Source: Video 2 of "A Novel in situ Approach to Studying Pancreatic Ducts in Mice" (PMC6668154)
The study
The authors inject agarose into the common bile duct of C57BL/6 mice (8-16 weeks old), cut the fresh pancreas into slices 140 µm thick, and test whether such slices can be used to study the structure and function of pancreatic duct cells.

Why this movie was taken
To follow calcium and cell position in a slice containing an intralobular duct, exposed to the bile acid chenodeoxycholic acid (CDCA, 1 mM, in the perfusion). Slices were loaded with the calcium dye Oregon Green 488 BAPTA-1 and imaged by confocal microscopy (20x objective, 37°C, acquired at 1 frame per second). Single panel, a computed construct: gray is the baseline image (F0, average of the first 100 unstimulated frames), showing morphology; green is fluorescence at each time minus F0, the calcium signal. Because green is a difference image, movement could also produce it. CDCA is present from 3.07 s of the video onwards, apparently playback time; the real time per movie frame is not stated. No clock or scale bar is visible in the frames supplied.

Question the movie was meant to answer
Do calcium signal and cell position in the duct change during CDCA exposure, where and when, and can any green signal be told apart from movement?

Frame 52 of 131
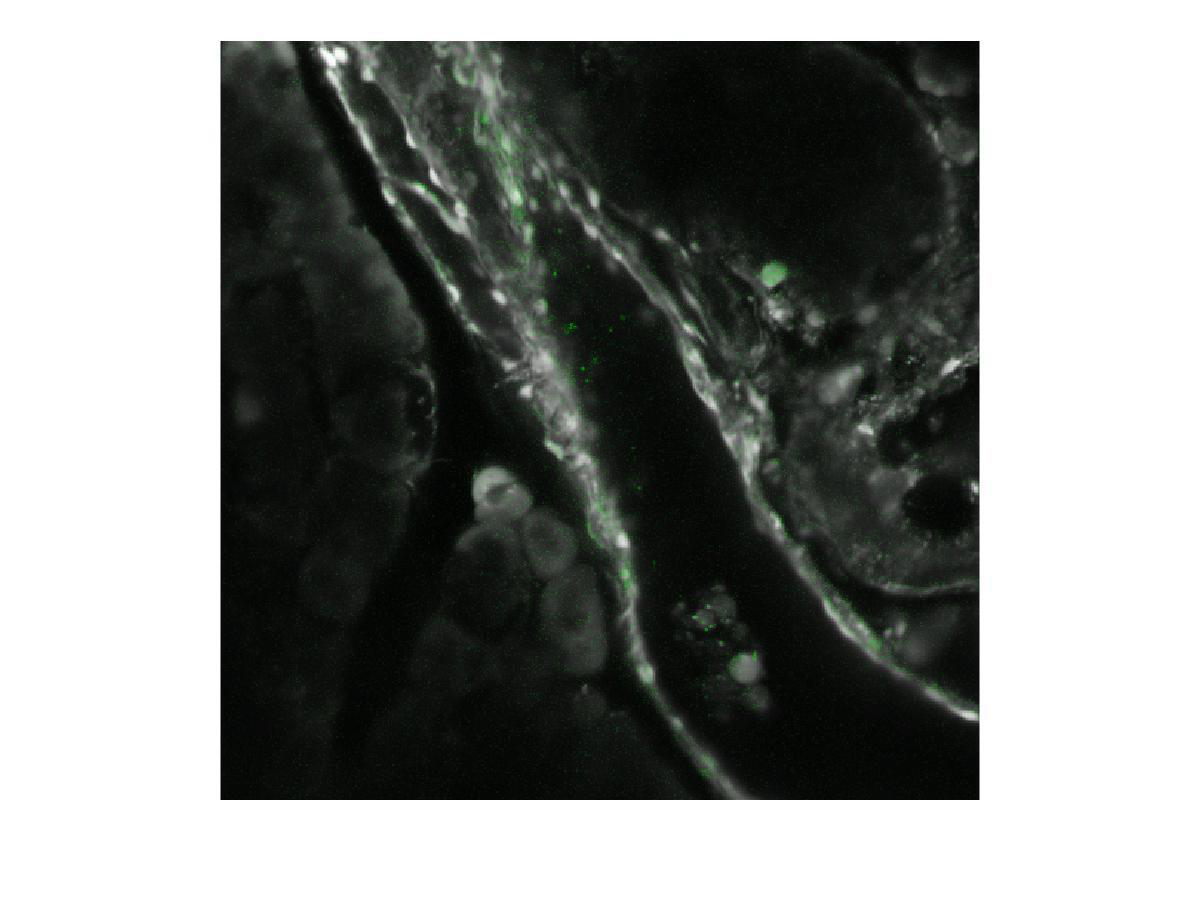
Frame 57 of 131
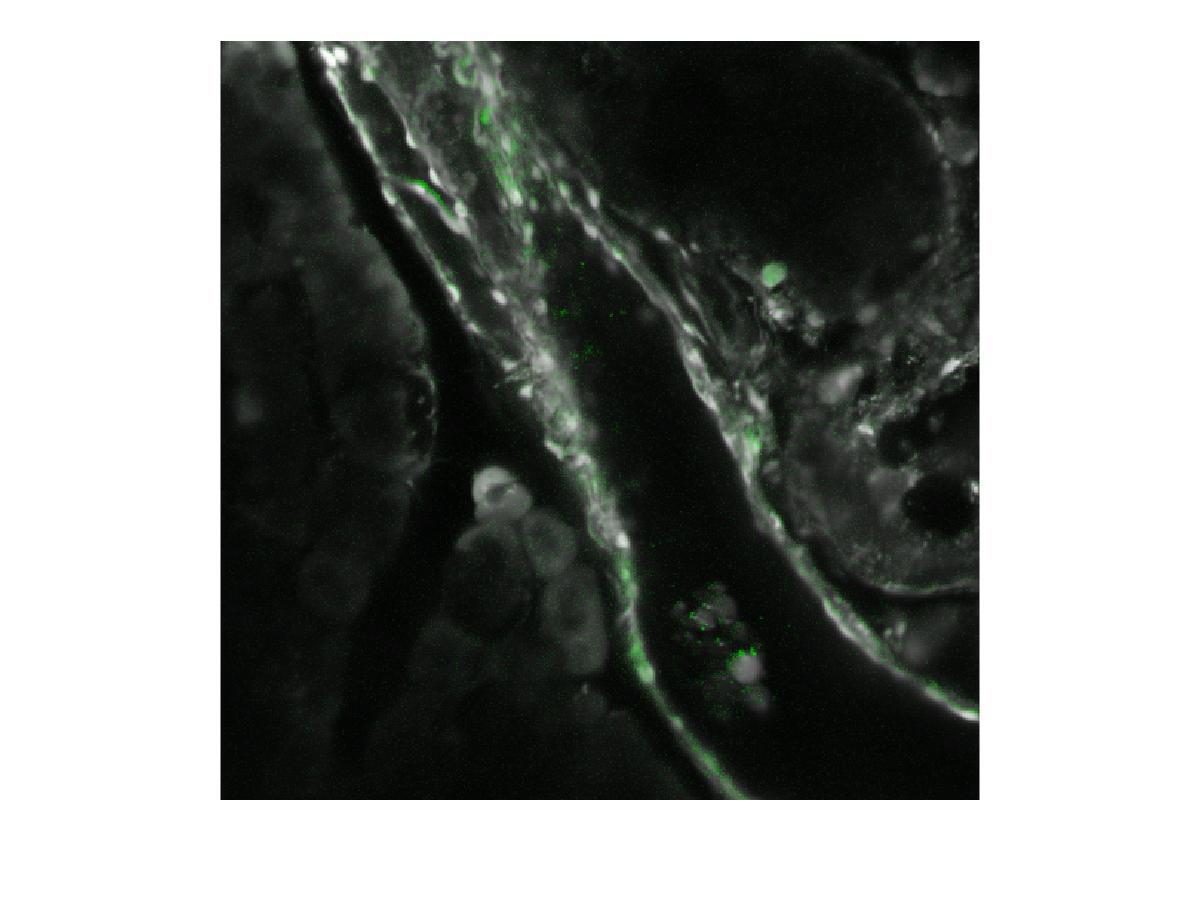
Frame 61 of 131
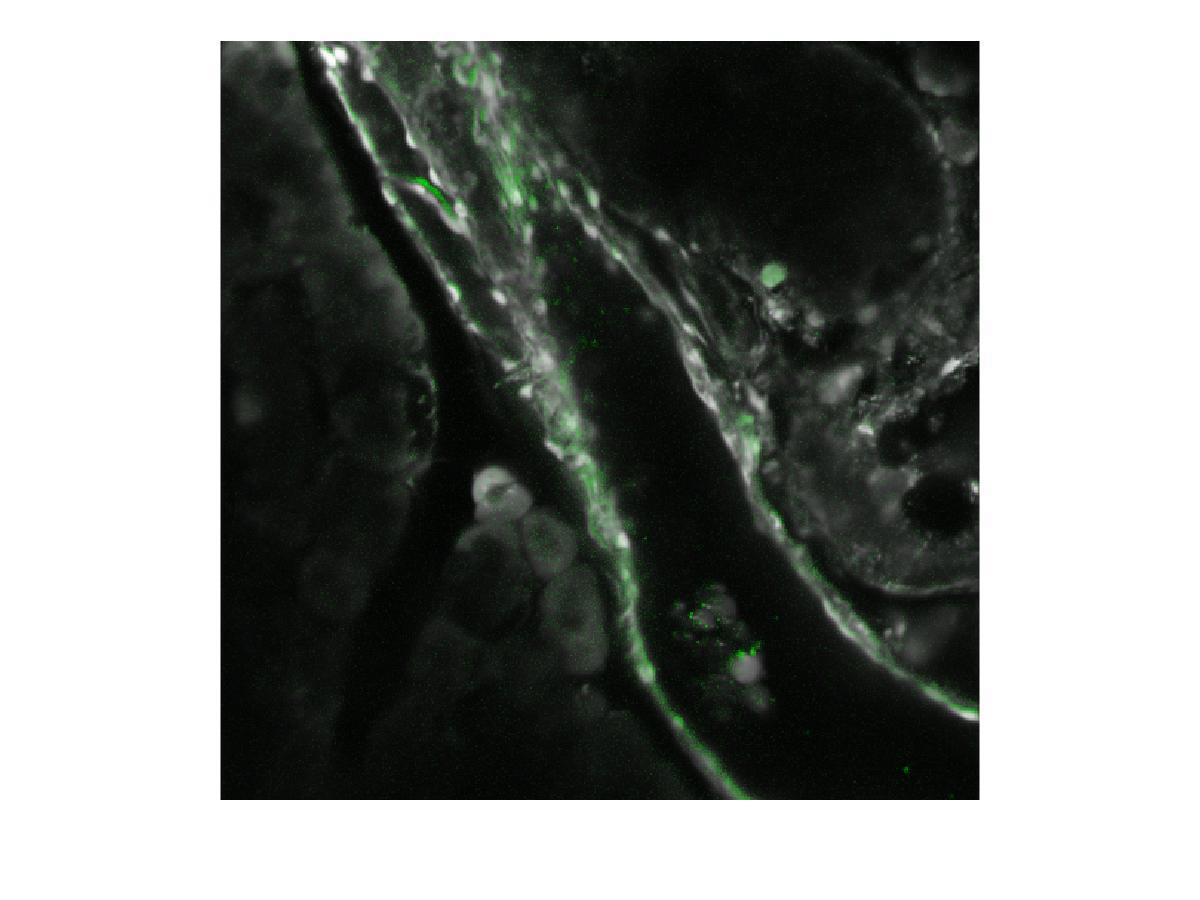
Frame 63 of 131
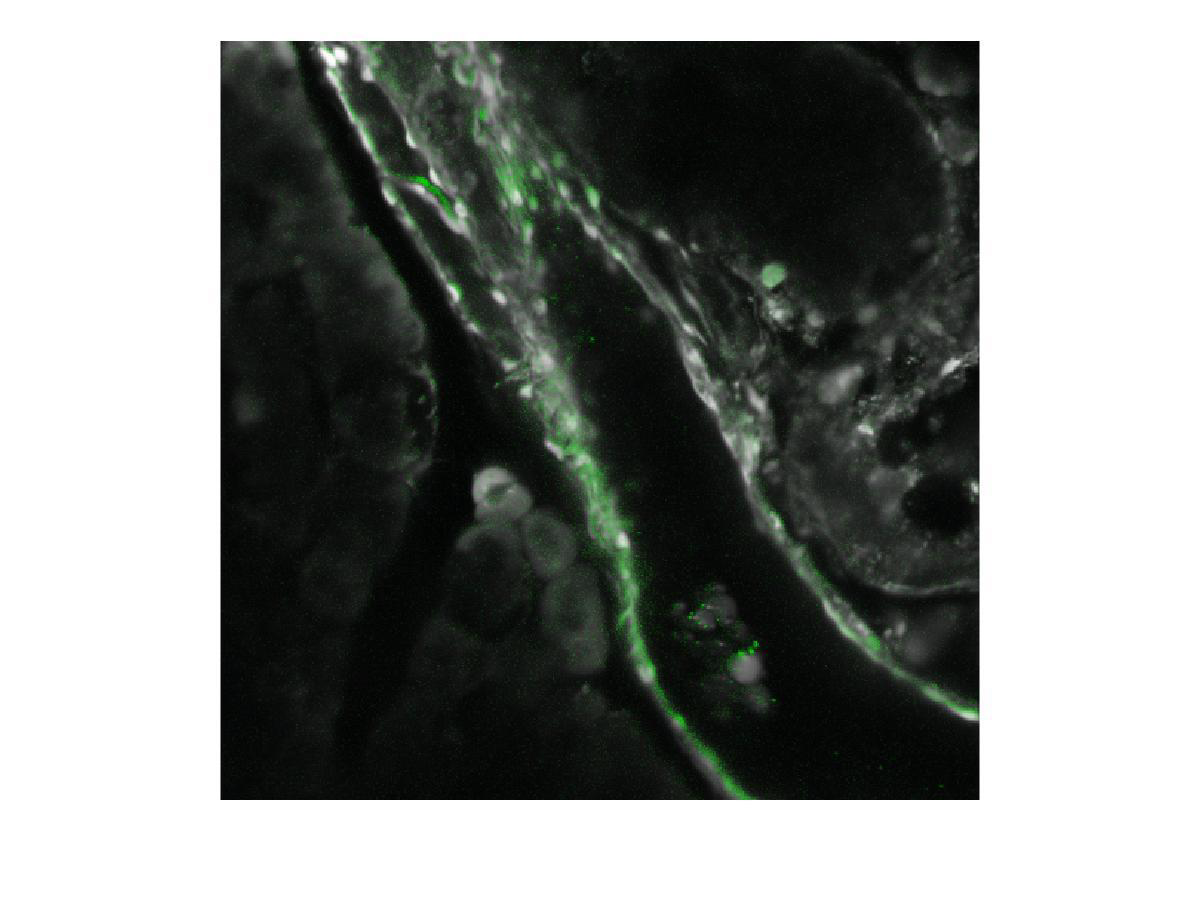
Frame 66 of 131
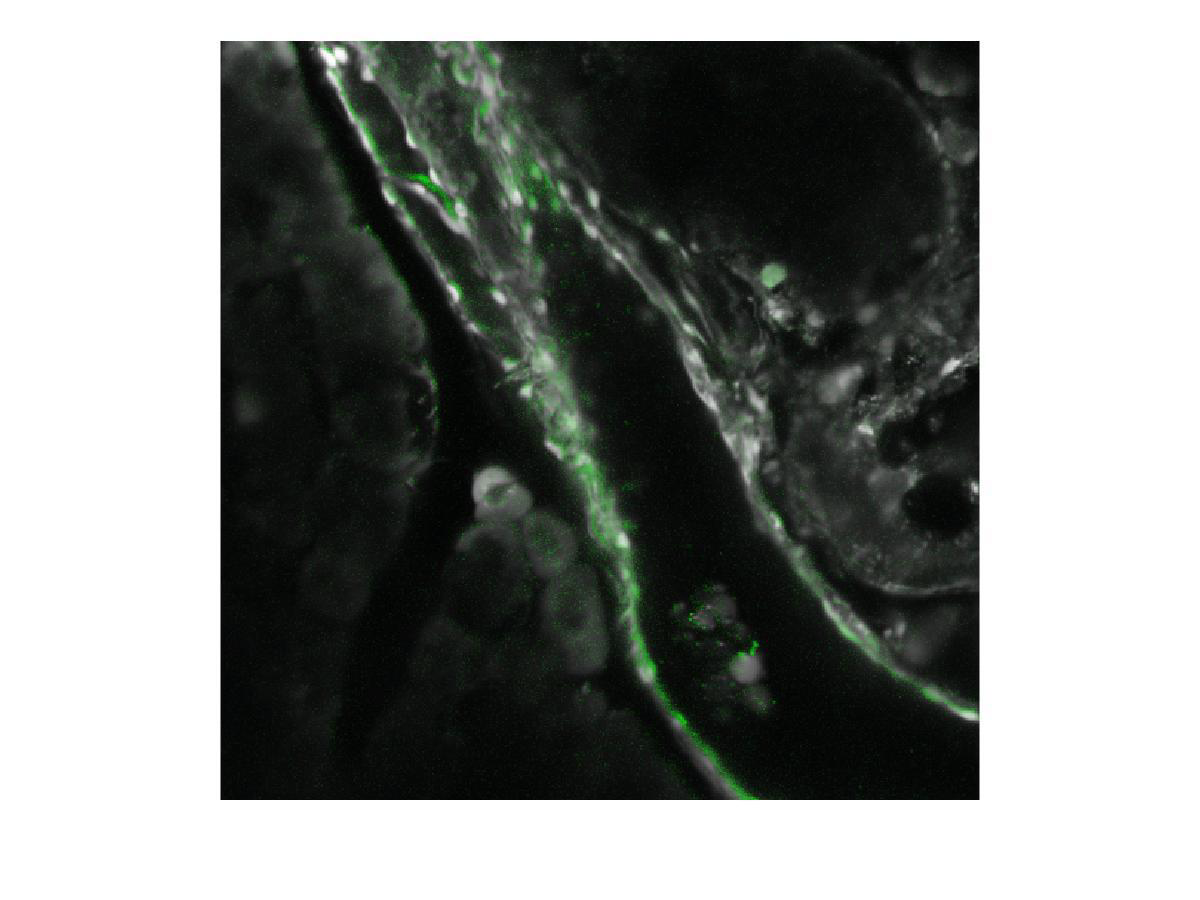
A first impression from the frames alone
Wall-filling signal precedes and decays before the displacement at the same duct. Seen: patchy signal inside the first wall starts near frames 50-53, spreads to the thick stretch by 57-60 and is strongest near 69. The notes place it at about 40% of peak by 92, when the edge bands keep 60-90%. Inference: a calcium rise could trigger a slower mechanical or volume response, for example by opening ion channels or activating contractile cells. Alternatively both are independent effects of CDCA, or the interior signal is itself an early depth movement.

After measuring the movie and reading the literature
Duct wall calcium rises before wall moves
In one mouse pancreas slice given bile acid, all eight duct-wall stretches that clearly moved brightened, in keeping with a calcium rise, about ten movie frames before they shifted into the duct opening, an order of events the authors already reported.

The cause of the movement cannot be tested here: nothing blocks calcium, there is no second dye, and there is one slice. And the finding's literal decay claim fails: in 0 of 8 moving wall blocks does the signal fall before the wall starts to shift.

What holds is the order of onset. The green overlay is a difference image, so motion also makes green. I fitted each frame as the baseline wall brightened by a gain and moved by a shift. Of 12 blocks along two walls, 8 clearly move, by 2.5-8.2 display pixels. In 8 of 8 the gain rises first, by 5-17 frames (median 10.5), at every display scale tried. By position, interior leads at 101 of 120 in the first wall (3 reversed, 14 undefined) and 87 of 120 in the second (14 reversed, 17 undefined). The upper second wall is the weak place: one barely moving block shows gain and shift together.

The early signal in the thick and middle first wall is not in-plane motion: gain alone explains 0.96-0.99 at frame 63 and shift alone about a third. In the lower wall both already contribute. Late signal in thin stretches is mainly motion. Simulated simultaneous gain and shift produce shorter lags than the data. The interior spikes about every five frames, as several cells in Figure 4D do. Depth motion is unlikely but not excluded.

Gain fades before the wall returns in 6 of 8 moving blocks; two second-wall blocks fail. Some decay in a fixed region is the wall leaving it.

Three measurements speak against a simple chain from calcium to local movement. The thick stretch brightens strongly without resolvable shift. An acinar border across the outer gap shows edge signal in step with the wall, from frame 62 with a peak at 83, so surrounding tissue moves too. And although shift resembles a smoothed copy of gain, gain from one block predicts another block's shift just as well, so I withdraw that relation. Contraction triggered by calcium and independent bile-acid effects remain about equally likely.

The source paper already states the main result for this slice: calcium precedes displacement, some responders do not move, and motion does not explain calcium. Its Discussion favours myoepithelial contraction over osmosis. The only other movie is a depth stack. What I add is numbers and the moving acinar border. The finding is sound in its order, wrong in its decay wording, and already reported.

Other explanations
Probabilities overlap and are judgements.
A. Early brightening is depth movement (about 10%). For: one plane, no second dye, tissue does deform later. Against: spikes about 5 frames apart, little change in a left acinar region, and Figure 4D cell traces of calcium form from the same slice, although those share the single-plane limit.
B. CDCA moves the tissue independently of wall calcium, by volume, osmotic or surface effects (about 45% as cause of movement). For: gain without shift in 2 of 2 thick-stretch blocks; acinar border moves in step; lag relation not locally specific. Against: order in 8 of 8 moving blocks; authors argue against osmosis because 1 mM CDCA more likely inhibits bicarbonate secretion and cell shape is unchanged.
C. Calcium-triggered contraction by myoepithelial or other contractile cells (about 45%). For: order, delay, return; passive pulling could move the acinar border. Against: no contractile cell identified, no calcium block.
D. All green is in-plane motion: excluded for the early phase by (1).
E. Splice or repeated frames: unlikely; frame differences are smooth, 3.03-3.60.

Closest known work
Nearest: PMC6668154 (source; opened): same slice, order, conclusion and candidate mechanism. Left as new: only numbers (lag, shift size, return) and the observation that the acinar border moves in step.
PMC4459444 (passages opened): CDCA raises calcium in Capan-1 human duct cells, with ATP release and P2 receptor involvement; passages read do not describe wall movement.
PMC10657463 (passages opened): live human sweat glands, myoepithelial contraction displacing luminal nuclei and narrowing the lumen; analogue of the mechanism, other organ and stimulus.
PMC8626846 (not opened; abstract opening seen): oxytocin, phospholipase C and calcium in lacrimal myoepithelial contraction; lead only.

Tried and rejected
Literal 'decay before displacement': 0 of 8. Shift-only for early thick and middle signal, gain-only for late thin stretches. Simultaneous gain and shift as source of the lag. Leaky-integrator relation: dropped, foreign pairs fit as well. Universal 'edges smoother than interior': 3 of 4 stretches. 'Calcium fades before return' narrowed to 6 of 8 blocks. Shift in the thick stretch unusable in the a check fit (wanders to -5 with little gain in fit). Frame rate could not be read; about one frame per second is inferred from the 14 s median delay if CDCA starts near frame 46 (15 frames per second playback assumed).

